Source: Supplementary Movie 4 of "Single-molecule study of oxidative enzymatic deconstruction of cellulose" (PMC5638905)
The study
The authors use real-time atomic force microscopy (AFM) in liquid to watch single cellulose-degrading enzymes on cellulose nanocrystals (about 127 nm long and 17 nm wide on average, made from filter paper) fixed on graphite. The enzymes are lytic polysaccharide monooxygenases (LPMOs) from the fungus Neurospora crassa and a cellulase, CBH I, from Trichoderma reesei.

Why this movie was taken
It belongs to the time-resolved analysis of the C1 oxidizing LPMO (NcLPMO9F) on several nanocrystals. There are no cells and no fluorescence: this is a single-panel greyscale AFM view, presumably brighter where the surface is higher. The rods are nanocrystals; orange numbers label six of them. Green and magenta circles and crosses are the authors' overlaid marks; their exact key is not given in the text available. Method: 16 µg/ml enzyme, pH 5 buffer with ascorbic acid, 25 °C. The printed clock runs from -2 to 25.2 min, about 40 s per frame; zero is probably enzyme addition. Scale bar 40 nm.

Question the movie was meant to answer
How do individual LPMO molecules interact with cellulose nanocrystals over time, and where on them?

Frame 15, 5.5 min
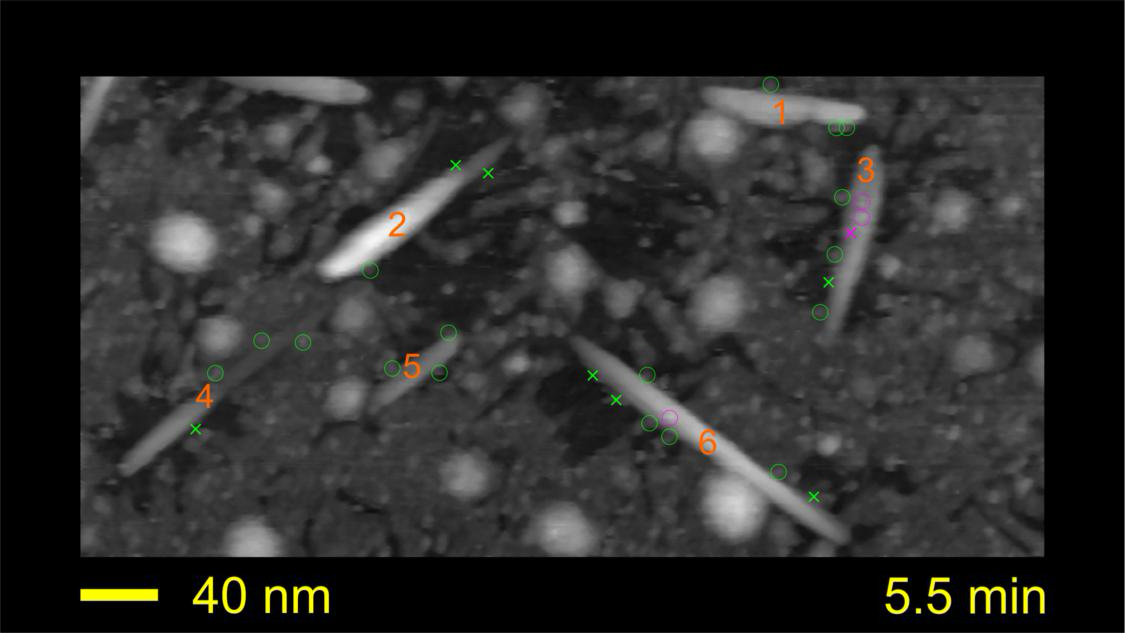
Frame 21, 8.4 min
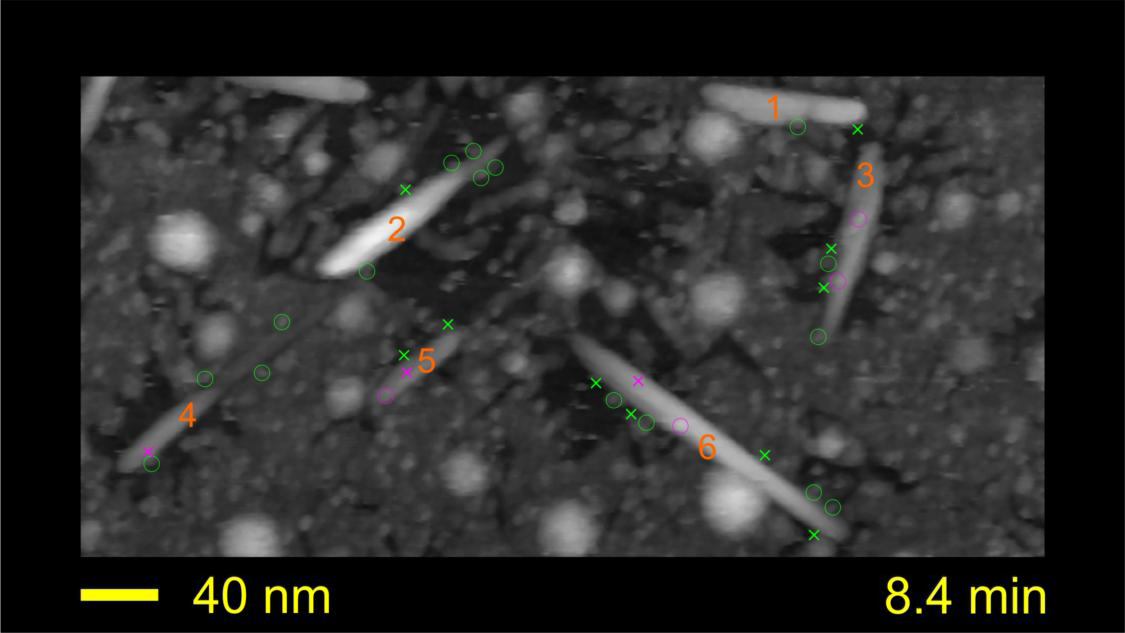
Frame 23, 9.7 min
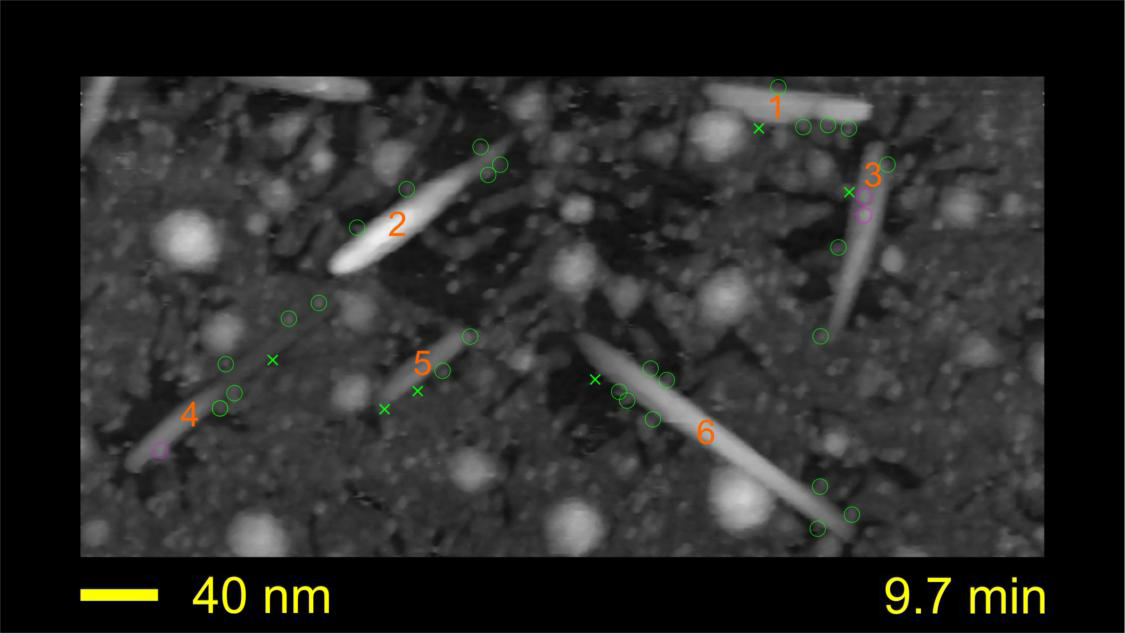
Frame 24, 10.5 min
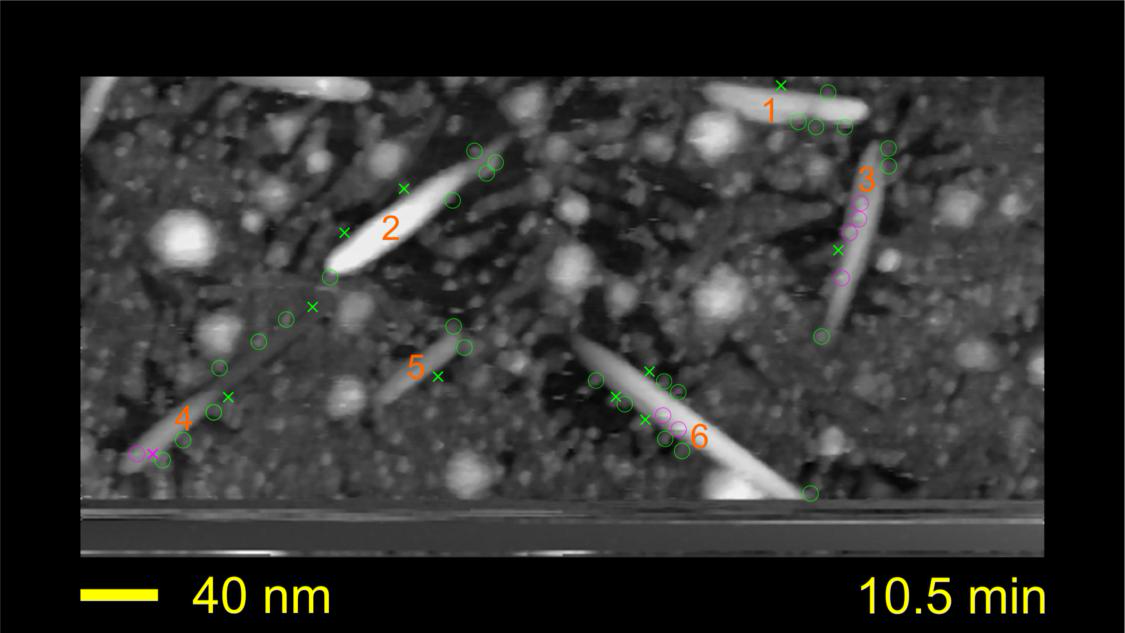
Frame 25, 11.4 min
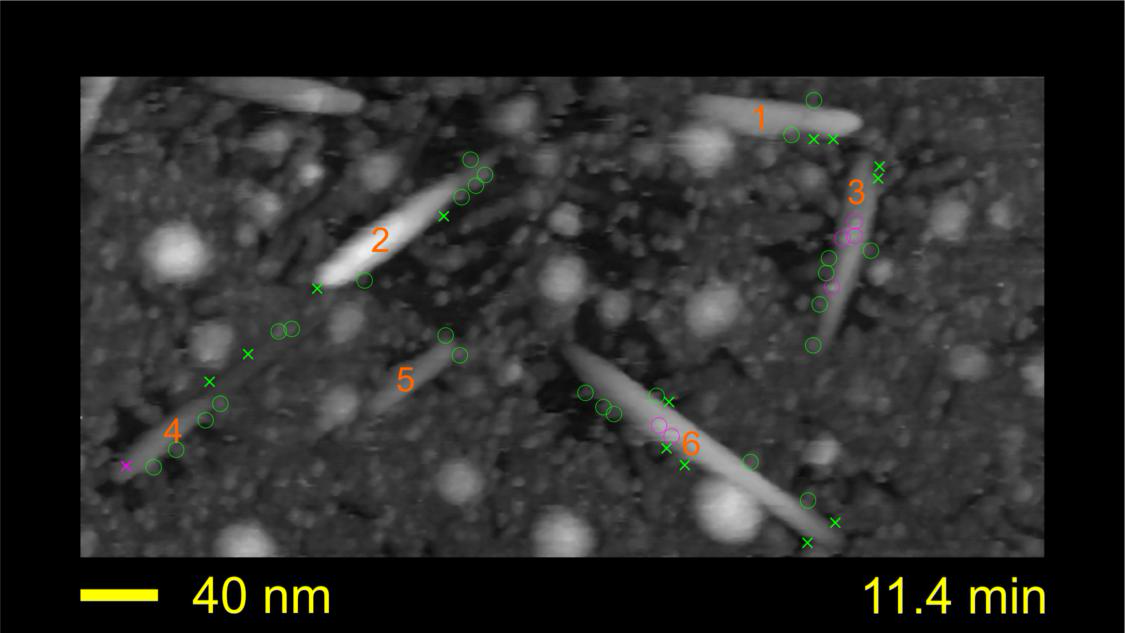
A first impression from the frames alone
Two fixed upper-face docking spots on crystal 6 are refilled again and again for over 20 minutes. Seen: upper-face circles on crystal 6 mostly return to two places about 9-10 nm apart, roughly 60 and 70 nm from the upper tip (my approximate readings from the close-ups, measured from the tip to cancel drift). The nearer place or its immediate surroundings is marked around 3.5, 5.5, 10.5-11.4, 13.0, 14.6-16.9, 20.6, 22.9 and 25.2 min, with crosses between most episodes. The farther one is marked at 8.4, 10.5-11.4, 13.8-16.1 and 18.4-19.1 min. The lower half of the crown has almost no upper-face marks (one near 4.5 min). The notes report reuse generally and stress the margin row. This case is cleaner because the sites lie on the crystal, away from the graphite corner. Inference: a durable local defect, loosened chain or exposed facet about the size of one enzyme that survives many visits. If each visit cut the chain there, the site might be expected to change, so its persistence is puzzling.

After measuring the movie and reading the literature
Cellulose-cutting enzymes seem to reuse landing spots
On one cellulose crystal, 15 of 22 marked enzyme visits to the upper face fell at two places about 9 nm apart; at one of them an enzyme-sized bump clearly came and went, but whether different molecules returned is not shown.

What is missing comes first. No movie gives an independent repeat, no inactive-enzyme control exists, and without trace/retrace data a loose object moved by the tip cannot be excluded.

The claim is that an oxidative cellulose-cutting enzyme, LPMO, keeps landing on the same two places on the upper face of crystal 6. I registered the frames to this crystal and located the authors' marks automatically. On the marks, the claim holds: 15 of 22 episodes, and 24 of 32 circles, fall in two tight groups 9 nm apart. Each scatters by about 1 nm along the crystal and is steadier on it than in the image panel. They sit on the shoulder, about 63 and 72 nm from the upper tip.

The marks are human judgement, so I tested the heights beneath them. At the near site a bump of at least 0.74 nm is present in 10 of 12 measurable circled frames, 0 of 6 crossed frames and 1 of 14 unmarked frames. Its mean, 0.98 nm, is compatible with the paper's 1.5 ± 0.7 nm for LPMO, and it is absent before enzyme. The far site is weaker: a clear bump in 3 of 7 measurable circles, and p=0.07 against crossed frames.

The paper's average rate predicts about 0.14 visits to an enzyme-sized site in 22 min, though I compared it with the fullest spots. Random placement never matched the clustering when gaps of one frame were joined. At two frames p was 0.03-0.21, and at three or five frames clustering disappeared (p 0.40-0.99). The case therefore needs short vacancies to be real. Near-site heights in crossed frames say they are, but not that a different molecule returned.

The serious rival is a loosely held enzyme or fibril end flicking on and off. Streaks on this flank in several frames favour it. Bumps at both sites together are clear in only 2 of 5 doubly circled frames.

Movie 3 is a crop of the same frames. On crystals 3 and 4 the marks also show refilled crown spots, untested for height; crystal 3 also carries one mark never crossed from frame 11 to 43.

The source text and Figs 1-3 report averages, not reuse of individual places; the supplementary figure images were not opened. Unequal binding sites on cellulose are expected. The modest conclusion is that durable preferred spots are somewhat more likely than not on this crystal. Their nature, and whether cutting occurs there, is untested; the two spots may be one strip.

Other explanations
1. One or two loosely held objects (stuck enzyme or loose fibril end) flicking on and off or hopping between the sites, perhaps moved by the tip: about 30%. For: scan-line streaks or ledges on this flank in frames 19, 21-23, 25, 29, 39, 41, some unmarked; near emptying and far filling in the next frame 3 times (11-12, 27-28, 40-41), though about 1.5 would be expected by chance (my estimate); many short gaps. Against: bumps at both sites together in frames 25 and 36; baseline in frames 13-14 and 17-18; the paper reports that none of at least 400 LPMOs moved.

2. Permanent bump near a detection threshold, or annotator habit: about 15%. For: hand-placed marks; far-site circles without a bump; on crystal 3 a circle near -16 nm, frames 11-43, never crossed. Against: near-site bump absent before enzyme and in crossed frames.

3. Scan-row or feedback artefact: about 5%. For: streaked bumps. Against: positions steadier on the crystal than in the panel.

The 8-9 nm spacing is near marker diameter (about 8.4 nm) and tip radius is 5 nm, so the two sites could be one 15-nm strip; frame 36 shows four marks in a row at 8-9 nm.

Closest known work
PMC5638905 (source; opened and read): nearest. Same enzyme and recording; reports on/off rates averaged over the top face. Left as new: how visits are distributed over individual places on the crown.
PMC12699106 (opened by keyword only): single-molecule fluorescence of an AA9 LPMO on cellulose fibrils, counting binding under different reductants; passages returned do not mention nanometre-scale reuse.
PMC5815216 (opened by keyword, no passages returned): AFM of LPMO increasing cellulose accessibility; cannot be compared in detail.
PMC8390518, PMC6969433 (search openings only): single-molecule Cel7A, a cellulase.
Unequal binding sites on cellulose are established knowledge. Reuse of single crown sites by an LPMO was not seen in five searches of titles and abstracts, which is a limited search.

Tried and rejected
Blind peak-finding against a temporal median recovered only 23 of 30 magenta circles and also found unmarked peaks, 14 of them at the window edge; the median was contaminated by frequent occupancy and the label, so I relied on the local-baseline test. A first height test could not read crossed frames, and in it far-site circles in frames 29 and 31 showed no bump; the revised mask gave 0.54 and 0.38 nm there. Row-locked artefact tested and not favoured. One script failed on a shape error. A 9-nm lattice was set aside because it matches marker size and tip resolution. Movie 3 rejected as a replicate; its clock spans 9.5 min where Movie 4 shows 7.0 min for the same frames, so durations are uncertain by about 35%. Crystal 1 gave no marks in my detector although the movie shows some. Crystals 2 and 5 were not analysed.

